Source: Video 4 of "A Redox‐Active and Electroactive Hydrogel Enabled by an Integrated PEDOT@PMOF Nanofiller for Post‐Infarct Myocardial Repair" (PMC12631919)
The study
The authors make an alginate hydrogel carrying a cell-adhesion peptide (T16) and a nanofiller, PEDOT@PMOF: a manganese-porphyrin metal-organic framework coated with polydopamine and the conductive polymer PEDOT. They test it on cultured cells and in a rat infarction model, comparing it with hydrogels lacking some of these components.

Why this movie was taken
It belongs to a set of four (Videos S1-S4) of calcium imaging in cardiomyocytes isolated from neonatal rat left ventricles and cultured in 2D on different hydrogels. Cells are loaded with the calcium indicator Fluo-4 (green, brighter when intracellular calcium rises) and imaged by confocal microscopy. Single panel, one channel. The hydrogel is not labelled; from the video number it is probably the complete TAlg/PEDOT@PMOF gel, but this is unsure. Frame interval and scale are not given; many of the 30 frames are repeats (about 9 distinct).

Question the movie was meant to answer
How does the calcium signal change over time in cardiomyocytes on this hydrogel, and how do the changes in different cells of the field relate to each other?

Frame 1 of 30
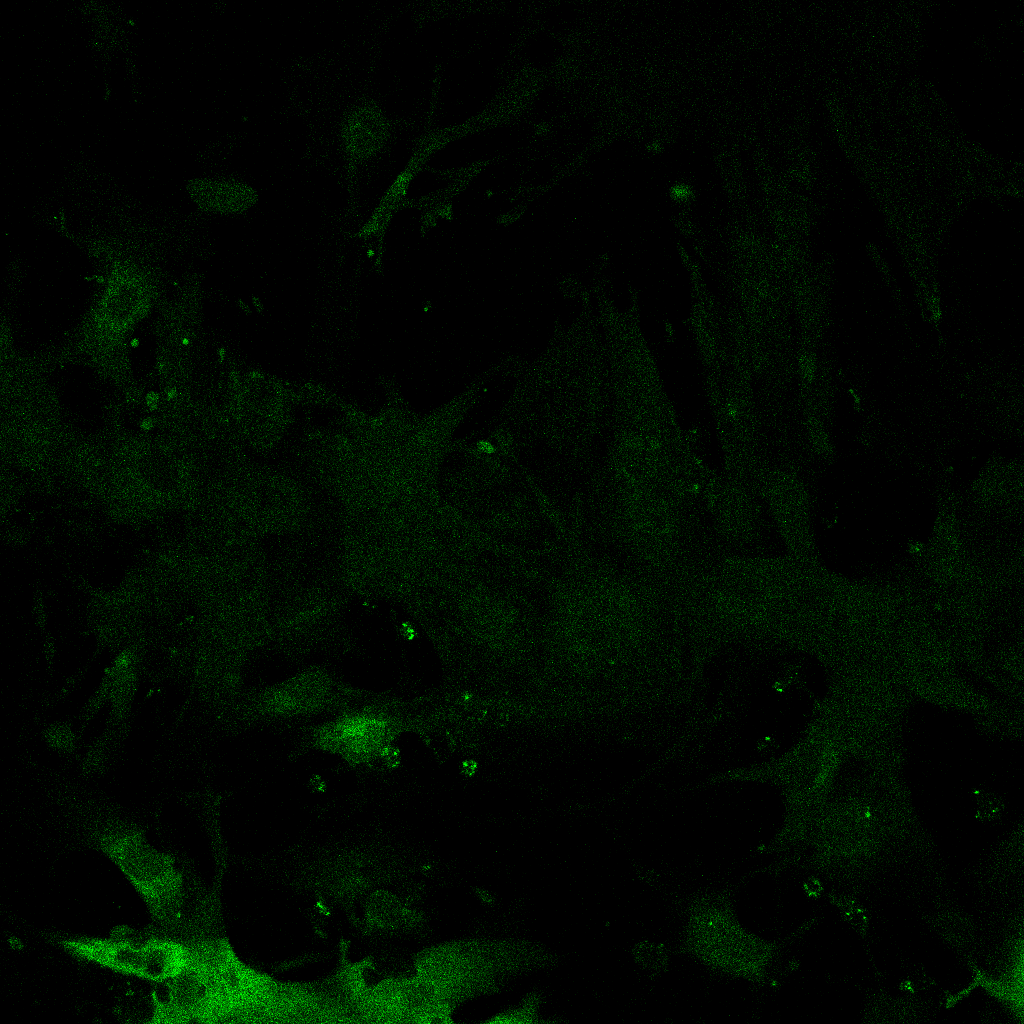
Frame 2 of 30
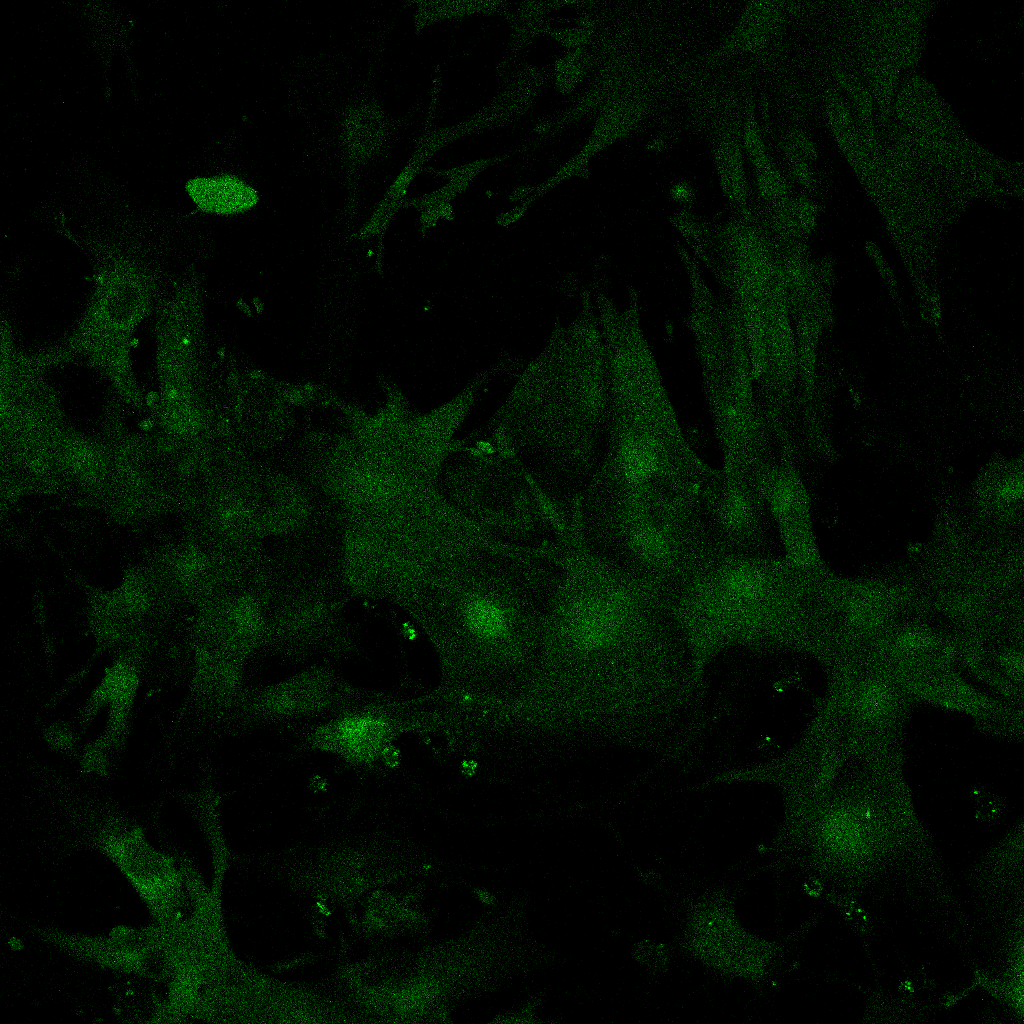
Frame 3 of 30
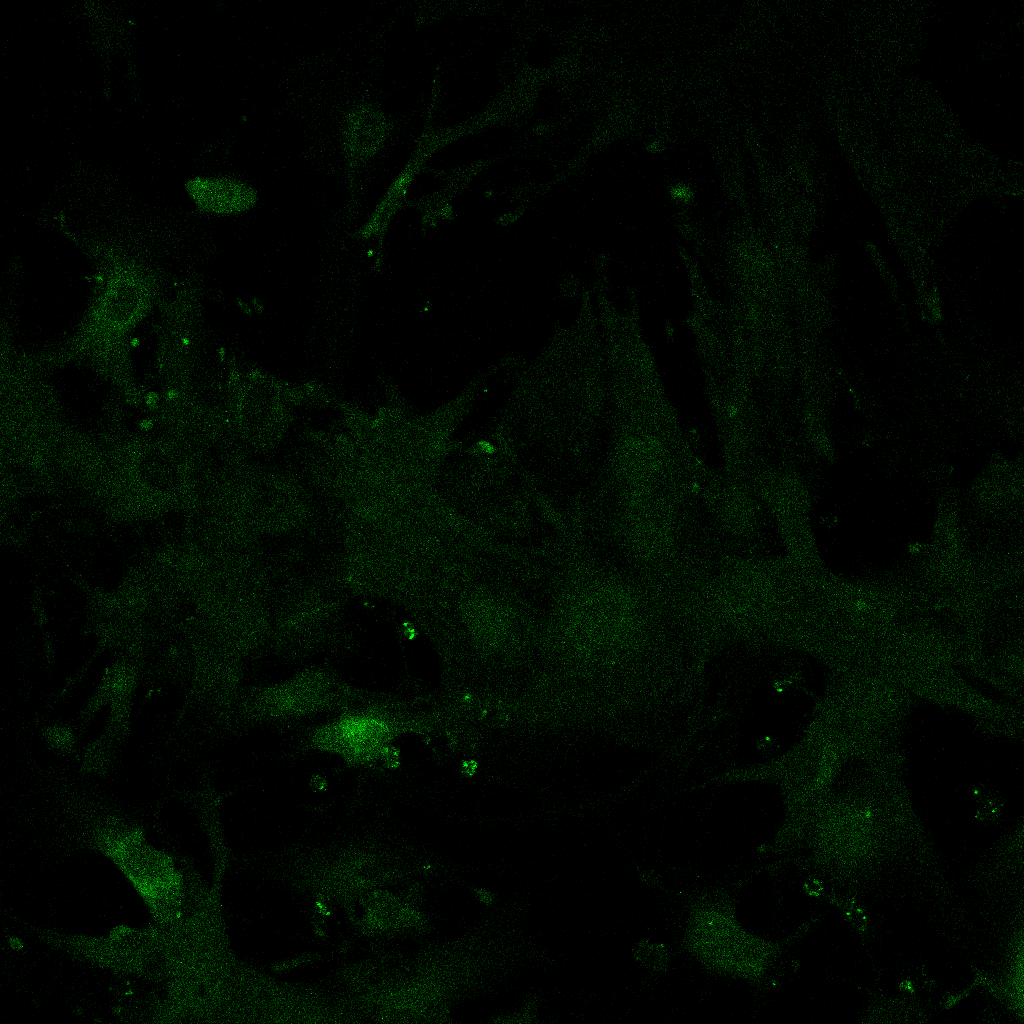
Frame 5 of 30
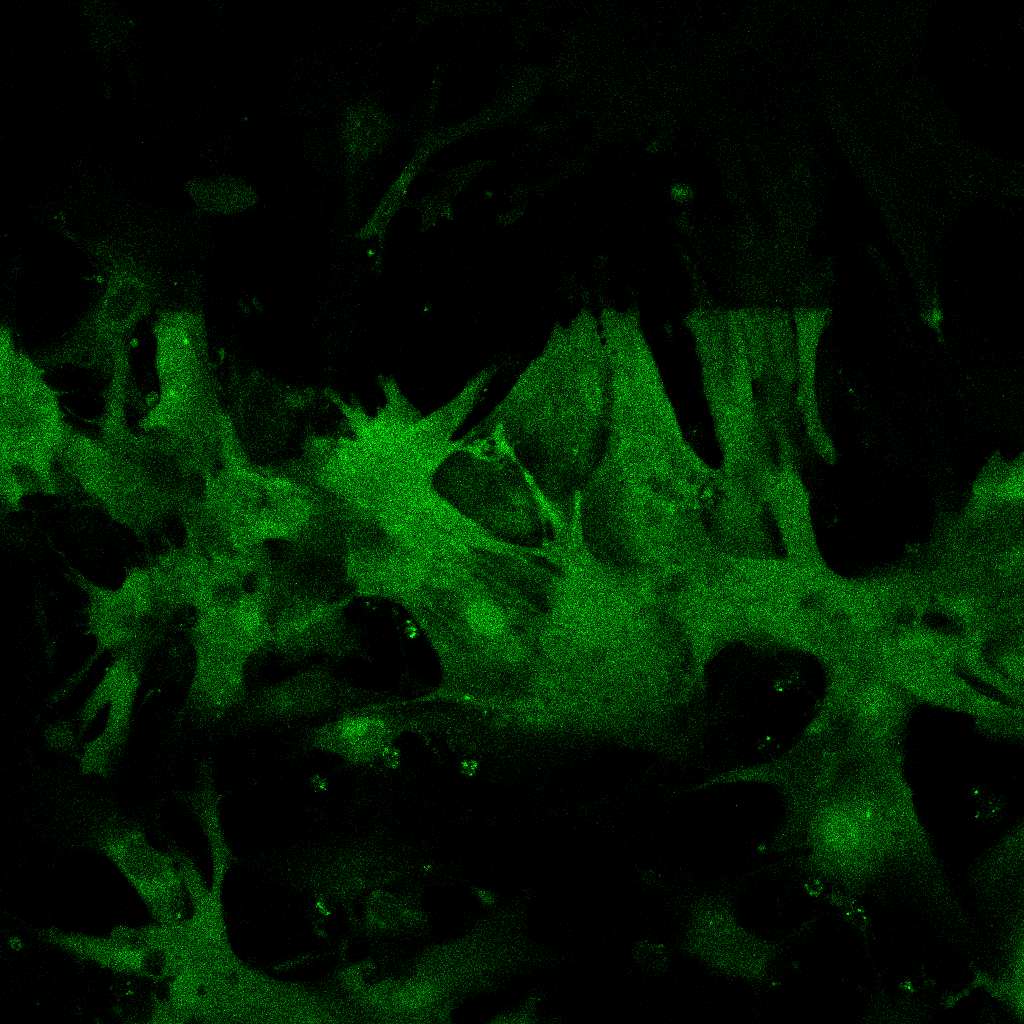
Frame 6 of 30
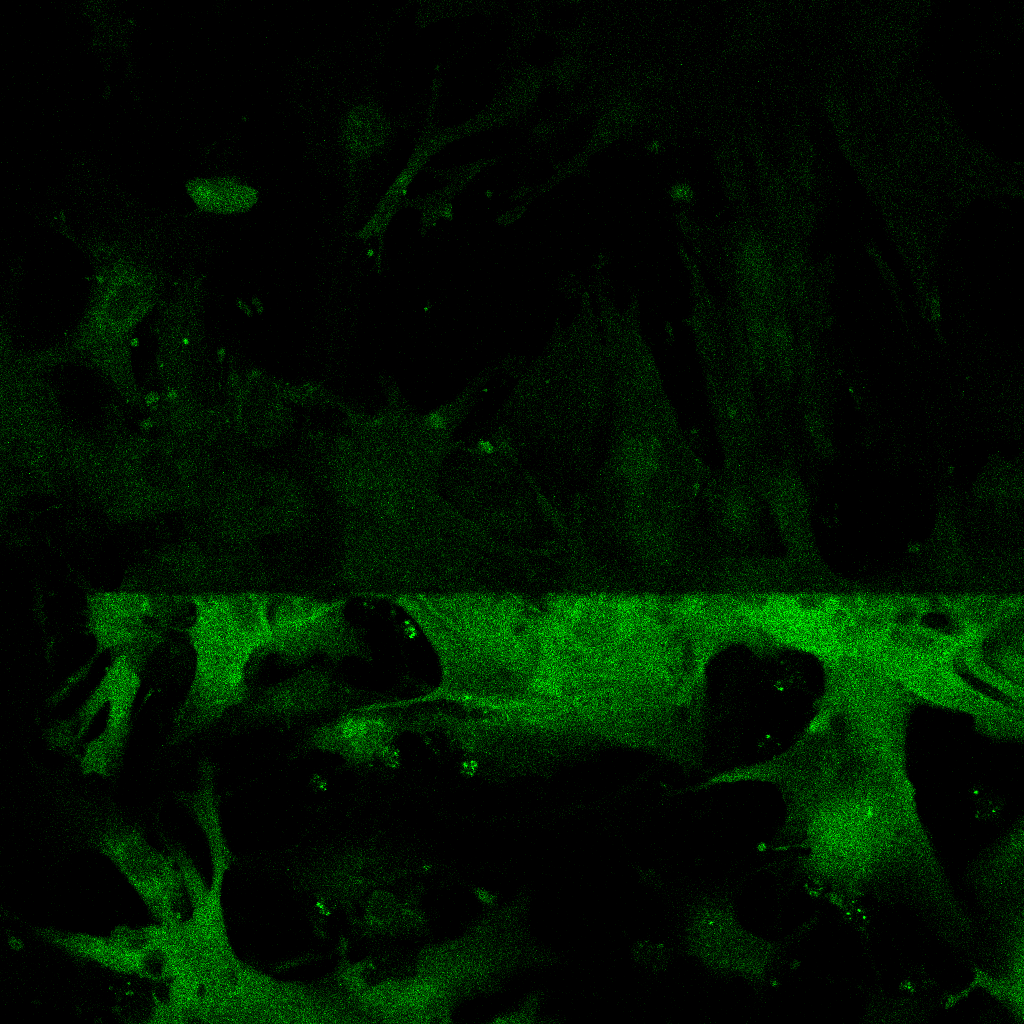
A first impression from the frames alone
A cell with no visible contact follows the sheet's beats and recovers more slowly. Seen: it is bright when scanned soon after a sheet onset (frames 2, 6, 7, 11, 12) and dim after rest (frames 1, 5). Notes put its decay at about half the speed of the sheet's. Inference: an unseen thin or dim process, a poorly loaded bridging cell, current through the conductive gel, mechanical pull through the gel or a shared trigger could link it. A link without cell contact would bear directly on the material's purpose, but one cell cannot show the route.

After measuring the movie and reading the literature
Slow oval cell keeps the sheet's beat
One oval heart-culture cell that looks isolated rose after 12 of 12 testable beats of the nearby sheet and its calcium fell about 2.5 times more slowly, but brightening the movie shows its foot meeting a faint neighbour in projection, the route of the link was not tested, and the paper already plots this cell as one of its example traces.

What could not be tested comes first: the movie has no membrane stain, connexin stain, depth or drug, so the route linking this cell to the sheet is inferred. Fig. S16, which shows this experiment, was read only as a caption.

The question is whether one oval cell, apparently apart from a beating sheet of neonatal rat heart cells, keeps time with it. It does. The 30 frames are separate, and slow scanning turns each beat into an edge that gives its time. I read 13 irregular sheet beats, mostly paired. The oval was raised after 12 of 12 that could be tested. Time since the last beat explains 96% of its brightness; shuffled trains never exceeded 59%. In 3 of the 12 it was already rising 26-46 scan rows later, tens of milliseconds if a frame lasts 1 s, as Fig. 3h implies.

It also recovers slowly: decay constant 0.98 frame against a field median of 0.36. This is not unique. Parts of the oval overlap the field, and other spots, some bottom cells and two rods are as slow. The cause is untested.

The isolation is doubtful. Stretched contrast shows a foot meeting a neighbour's faint lamella in projection. Against a simple link, that lamella shows no calcium transient in two of two regions and the neighbour's body only a small one; it could carry current passively, which was not shown. In one of 30 scans, frame 10, the oval rose between beats, brighter at its left end: one event, fitting spontaneous release.

On gels without PEDOT, one isolated-looking pair (TAlg/PMOF) and two of three tested regions (TAlg) follow shared beats above the 99% null level; one TAlg cell does not. These fits are weaker than the oval's, two further TAlg/PMOF regions failed, AlgMA was not null-tested and hidden contacts were not excluded. They weaken a PEDOT-specific explanation without removing it.

The source paper already plots this cell as region 2 of Fig. 3h, with matching values, as a 'randomly selected' synchronous region. In the passages read it does not mention the separation, contact or slow decay. Fibroblast bridges and conductive-gel coupling are both in print. What is left as new is small and rests on one cell.

My reading is ordinary cell-borne coupling, about 65%; gel current and mechanical pull, about 10% each, remain open. Connexin-43 and membrane staining in a z-stack, with gap-junction block during faster recording, would decide.

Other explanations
1. Current through the conductive gel (about 10%). For: PEDOT gel; short lag in 3 of 12 beats; lamella silent. Against: an isolated-looking pair in S3 without PEDOT follows (r 0.92 with mid sheet, 0.78 top, 0.69 low; R2 0.52, null 99% 0.28), and two S2 groups follow (R2 0.55 and 0.35; null 99% 0.38 and 0.30). These fits are well below the 0.96 here. Not excluded; the needed gel comparison on proven contact-free cells is missing.
2. Mechanical pull through the gel (about 10%). For: would work on all gels. Against: tens-of-ms lag in 3 of 12 beats suits electrical triggering better. Gel strain was not measured and no contraction inhibitor used, so untested.
3. The oval as pacemaker or independent oscillator (about 5%). Against: R2 0.96 vs null maximum 0.59; frames 5 and 21, scanned 0.11 and 0.17 frame before a beat, are not raised above the decay curve (21.6; 41.6). For: the frame 10 rise comes 0.5 frame before a beat (1 event).
4. Shared outside trigger such as laser or flow (about 4%). Against: irregular doublets at varying scan rows; one S2 cell ignores the group.
5. Bleed-through, focus or repeated frames (about 1%). Against: ring round the cell 0.8-1.4 while the cell goes 21 to 111; saturation at most 1.6% of its pixels; no duplicates.
About 5% is left unassigned.

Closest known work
Nearest: PMC12631919 (opened; source) plots the same cell as trace 2 as evidence of synchrony. Left as new: only the foot meeting a neighbour, the measured slow decay, the scan-line lag bound and one off-beat event, all from one cell.
PMC3123623 (opened; only abstract passages returned): cardiomyocyte networks joined by fibroblasts synchronise, sometimes losing and regaining it. Same: a non-myocyte bridge. Differs: built on a chip with known contacts; here the bridge is inferred.
PMC6795503 (opened, passages; review): states that fibroblasts can transmit action potentials between isolated cardiomyocytes, and cites polypyrrole-chitosan gel coupling isolated cardiomyocyte populations in vitro (the cited papers were not opened). Same: both routes. Differs: material, and populations not one cell.
PMC517946 (abstract only): two isolated rat myocytes synchronised after making contact.
PMC8313529 (abstract only): mechanical communication in compressed spheroids.
PMC5349585, PMC4405540 (abstracts only): nuclear calcium regulated partly separately; slower nuclear decay was not checked in them.

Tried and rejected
Rejected: repeated frames; bleed-through; chance phase agreement. 
Came out negative: a transient in the touching lamella (0 of 2 regions), while the same measure finds the foot, rods and sheet finger; upper flap only weak (2.24 early, 1.86 late, R2 0.32). 
Failed or weak: automatic onsets in S2 and S3 were crude and in S3 missed the onset near 8.15 seen; S3 regions 'LL' (R2 0.06) and 'cell650' (below zero) did not fit, so no claim is made for them. One-point-per-frame correlation between S2 'arc' and 'bottom' is only 0.20. AlgMA groups only inspected: some pairs correlate (0.87, 0.88), others not. 
Not run: decay of isolated cells in S1-S3; search for hidden bridges in S2; null test for S1. No calls remain.

